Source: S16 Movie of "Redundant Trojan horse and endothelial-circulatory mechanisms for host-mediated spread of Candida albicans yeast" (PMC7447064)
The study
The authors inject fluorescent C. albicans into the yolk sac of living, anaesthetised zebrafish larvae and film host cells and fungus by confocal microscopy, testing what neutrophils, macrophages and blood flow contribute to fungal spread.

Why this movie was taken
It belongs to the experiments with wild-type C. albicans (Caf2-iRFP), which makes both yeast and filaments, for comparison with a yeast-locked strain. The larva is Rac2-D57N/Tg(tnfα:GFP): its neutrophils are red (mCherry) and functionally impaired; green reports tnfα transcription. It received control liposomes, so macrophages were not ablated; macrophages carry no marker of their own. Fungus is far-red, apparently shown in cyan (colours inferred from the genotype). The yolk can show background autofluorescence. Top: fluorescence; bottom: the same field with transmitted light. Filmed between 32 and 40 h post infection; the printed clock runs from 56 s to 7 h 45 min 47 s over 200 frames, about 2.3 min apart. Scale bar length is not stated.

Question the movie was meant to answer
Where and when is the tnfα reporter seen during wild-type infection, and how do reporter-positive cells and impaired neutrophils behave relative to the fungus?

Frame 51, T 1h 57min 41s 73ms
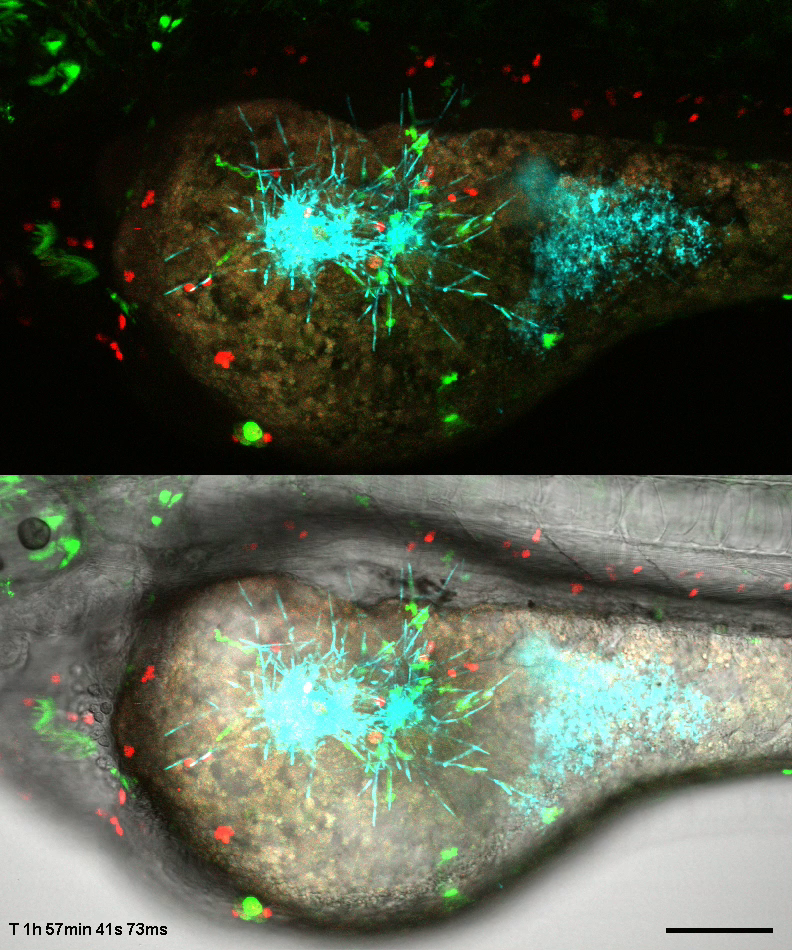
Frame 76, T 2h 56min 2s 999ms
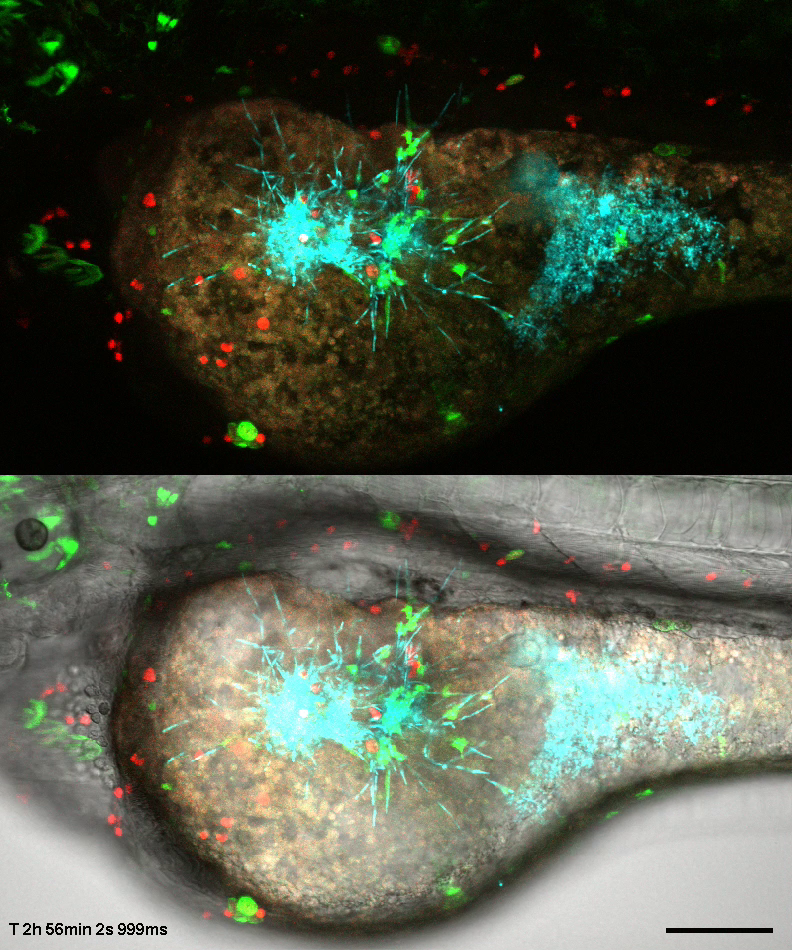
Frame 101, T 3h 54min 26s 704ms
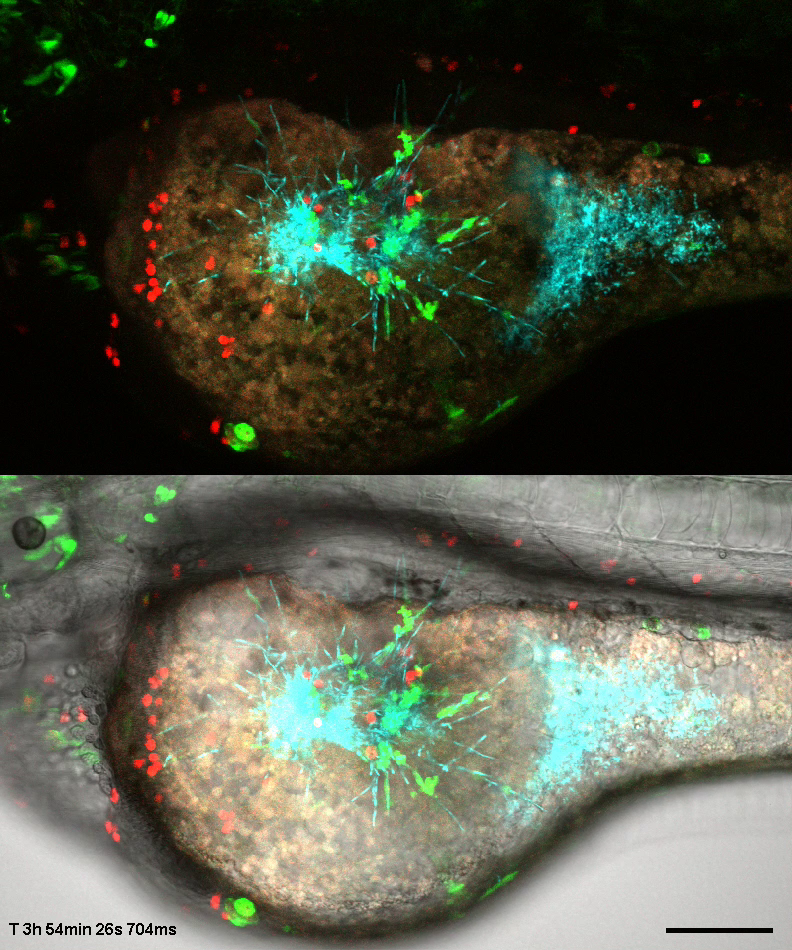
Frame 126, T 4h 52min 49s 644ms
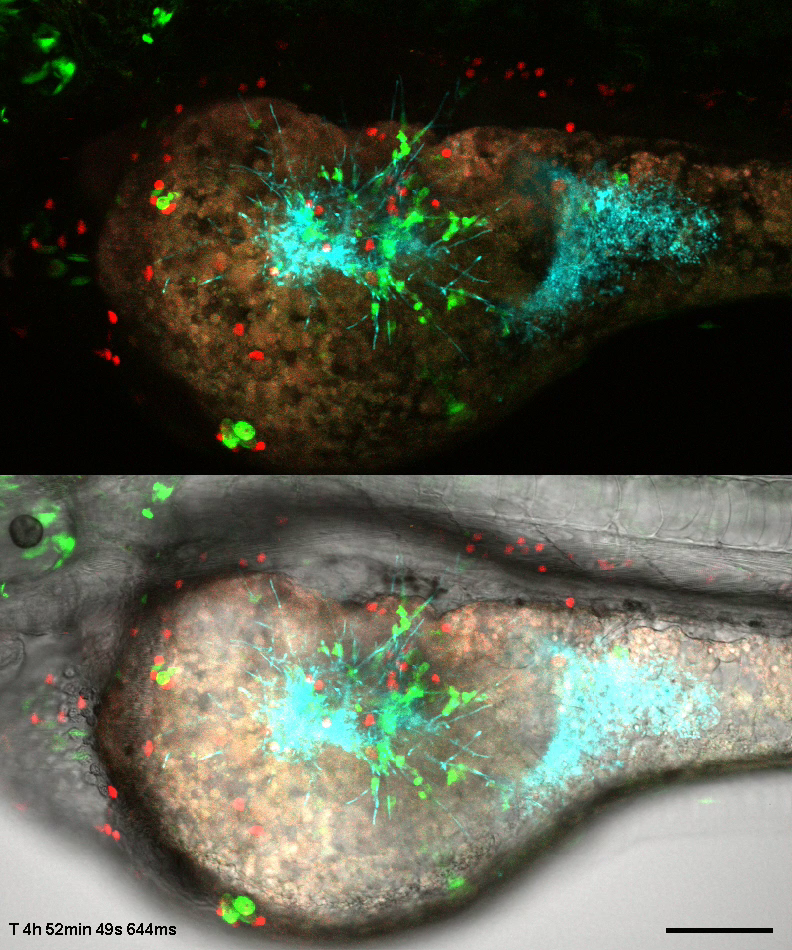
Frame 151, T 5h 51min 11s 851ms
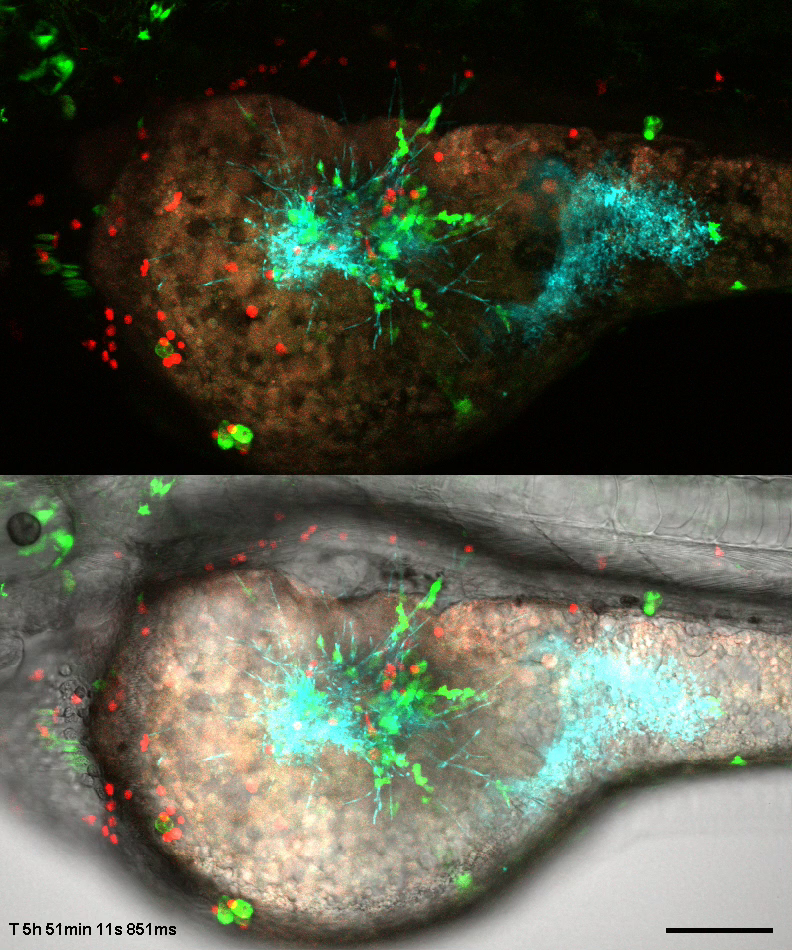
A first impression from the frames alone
Tnfα-expressing cells cross a large fungal patch without settling and stop on hyphae. Seen: several already bright reporter cells enter from the yolk extension, cross or skirt the granular patch and end up stretched on posterior-colony hyphae, while the patch itself stays almost free of resident reporter cells for nearly 8 h. Inference: hyphae, or host cells already attached to them, may attract or hold these cells more strongly. Alternatively, the patch may lie deeper in the yolk than the layer the cells crawl in. If depth is excluded, this would be morphotype-dependent host choice within one animal.

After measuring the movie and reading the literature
Immune cells pass yeast patch, gather on hyphae
In one Candida-infected fish larva, 4 of 5 tracked immune cells with an active inflammation-gene reporter that entered from the tail side passed a large granular fungal patch and reached a hyphal colony beyond it, where such cells build up; whether they choose hyphae or simply cannot reach the patch is untested.

The cause cannot be decided here: the two tests it needs, distance in depth between cells and fungus, and dwell time per accessible fungal surface, cannot be run on flat images.

What is seen holds up. Of five bright reporter cells tracked in from the yolk extension, four reach the hyphal front beyond the granular patch and one stays dorsal. About two of the four go over the patch interior; the rest mainly skirt it, and three are seen stretched on hyphae. Identities may swap within two pairs. Over nearly eight hours reporter area on the patch stays at 0.6-1.5%, as on bare yolk, while on the posterior colony it climbs from 12 to 37%. Cyan glare is not the reason: a pasted cell is recovered in at least 148 of 150 trials down to 40% brightness, though only 25 of 150 at 25%.

The distribution repeats in the one other movie that can test it. In S18, with functional neutrophils, macrophage cover on the mass core is 0.3-5% and rises from 8.6 to 36% at the right hyphal node.

Is it choice or access? Bright cells do not slow over the patch (9.2 versus 7.9 px per frame, p=0.32). Images were compiled as maximum projections, and part of the patch is out of focus. Hyphae do not suffice: some stay nearly bare in both larvae. Nor are they needed: yeast-locked infections gather lasting tnfα clusters, which in Fig 4E lie beside the large yeast mass. I favour access plus clustering around attached cells.

Several measurements go against that. The patch did not move with the yolk granules. Parts of it are fairly sharp. Two dim cells linger in it. In S18 the mass usually carries more macrophage signal than remote background, 12% versus 0.3% at first, and its displayed sharpness rises rather than falls. I therefore give access about 50% and a true preference for hyphae about 25%.

Fig 7 and the passages read report tnfα and recruitment per site, without comparing mass and hyphae. The nearest other paper opened finds, in vitro, macrophage migration independent of morphology and slower uptake of hyphae. What is left as new is the contrast within each of two larvae, a new case of a known kind.

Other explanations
1. Hyphae as such attract or hold cells more than yeast, about 25%. For: 4 of 5 entrants reach hyphae; distribution repeats in S18, where macrophage area is 0.3-5% on the mass core but rises 8.6 to 36% at the right node and 0.5 to 19-25% at the far-right hypha. Against: anterior-left hyphae in S16 (0.2-2.6%), and in S18 the long lower hypha (0.1-1.3%) and for most of the movie the thin upper hyphae (under 1%, then 2.7 and 6.6%), are nearly bare; reporter cells settle in yeast-locked infection.
2. Recruitment by already attached cells as main cause, about 20%. For: cover grows where cells already sit in both larvae. Against: does not explain the first site; the far-right hypha in S18 starts almost bare. Not tested by tracking arrivals.
3. Detection artefact from cyan display, under 5%. Against: 148-150 of 150 pasted cells recovered down to 40% brightness; the red macrophage channel in S18 is separate from cyan. For: only 25/150 recovered at 25% brightness.

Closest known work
Nearest paper opened besides the source: PMC3305454 (read in part). In vitro video microscopy; macrophage migration toward C. albicans did not depend on yeast-to-hypha switching, hyphae were engulfed more slowly, and it cites work in which macrophages favoured yeast for uptake. Same: macrophage handling of the two forms by time-lapse. Differs: in vitro, no tissue barrier, no mixed mass and colony. It argues against simple attraction to hyphae and would fit slow, long attachment.
PMC7447064 (opened, source): same movies; site-level recruitment and tnfα, no within-animal comparison found.
PMC12256248 (abstract only): hyphae are potent targets of neutrophil swarming; in vitro, neutrophils.
PMC6049935 (abstract only): zebrafish phagocytes recruited to, but unable to enter, the infected notochord; an access analogue with bacteria.
PMC3789746, PMC6520444 (abstracts only): zebrafish phagocyte responses to Candida, without this comparison stated.
Left as new: only the within-animal contrast, in two larvae, of a nearly empty granular mass beside a heavily covered part of the hyphal growth.

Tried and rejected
Low-threshold tracking was dominated by noise and yolk specks; replaced by bright-cell tracking. First motion script failed; the rerun was inconclusive on depth and did not support patch-yolk co-movement. The S18 automatic mask (macrophages 34-57% on hyphae, 0.5-12% on mass, 0.2-0.8% far away) is partly circular because some macrophages show far-red signal; fixed boxes used instead. Hyphae alone as a sufficient cause was rejected by bare hyphae in both larvae. S8 could not supply depth as displayed.

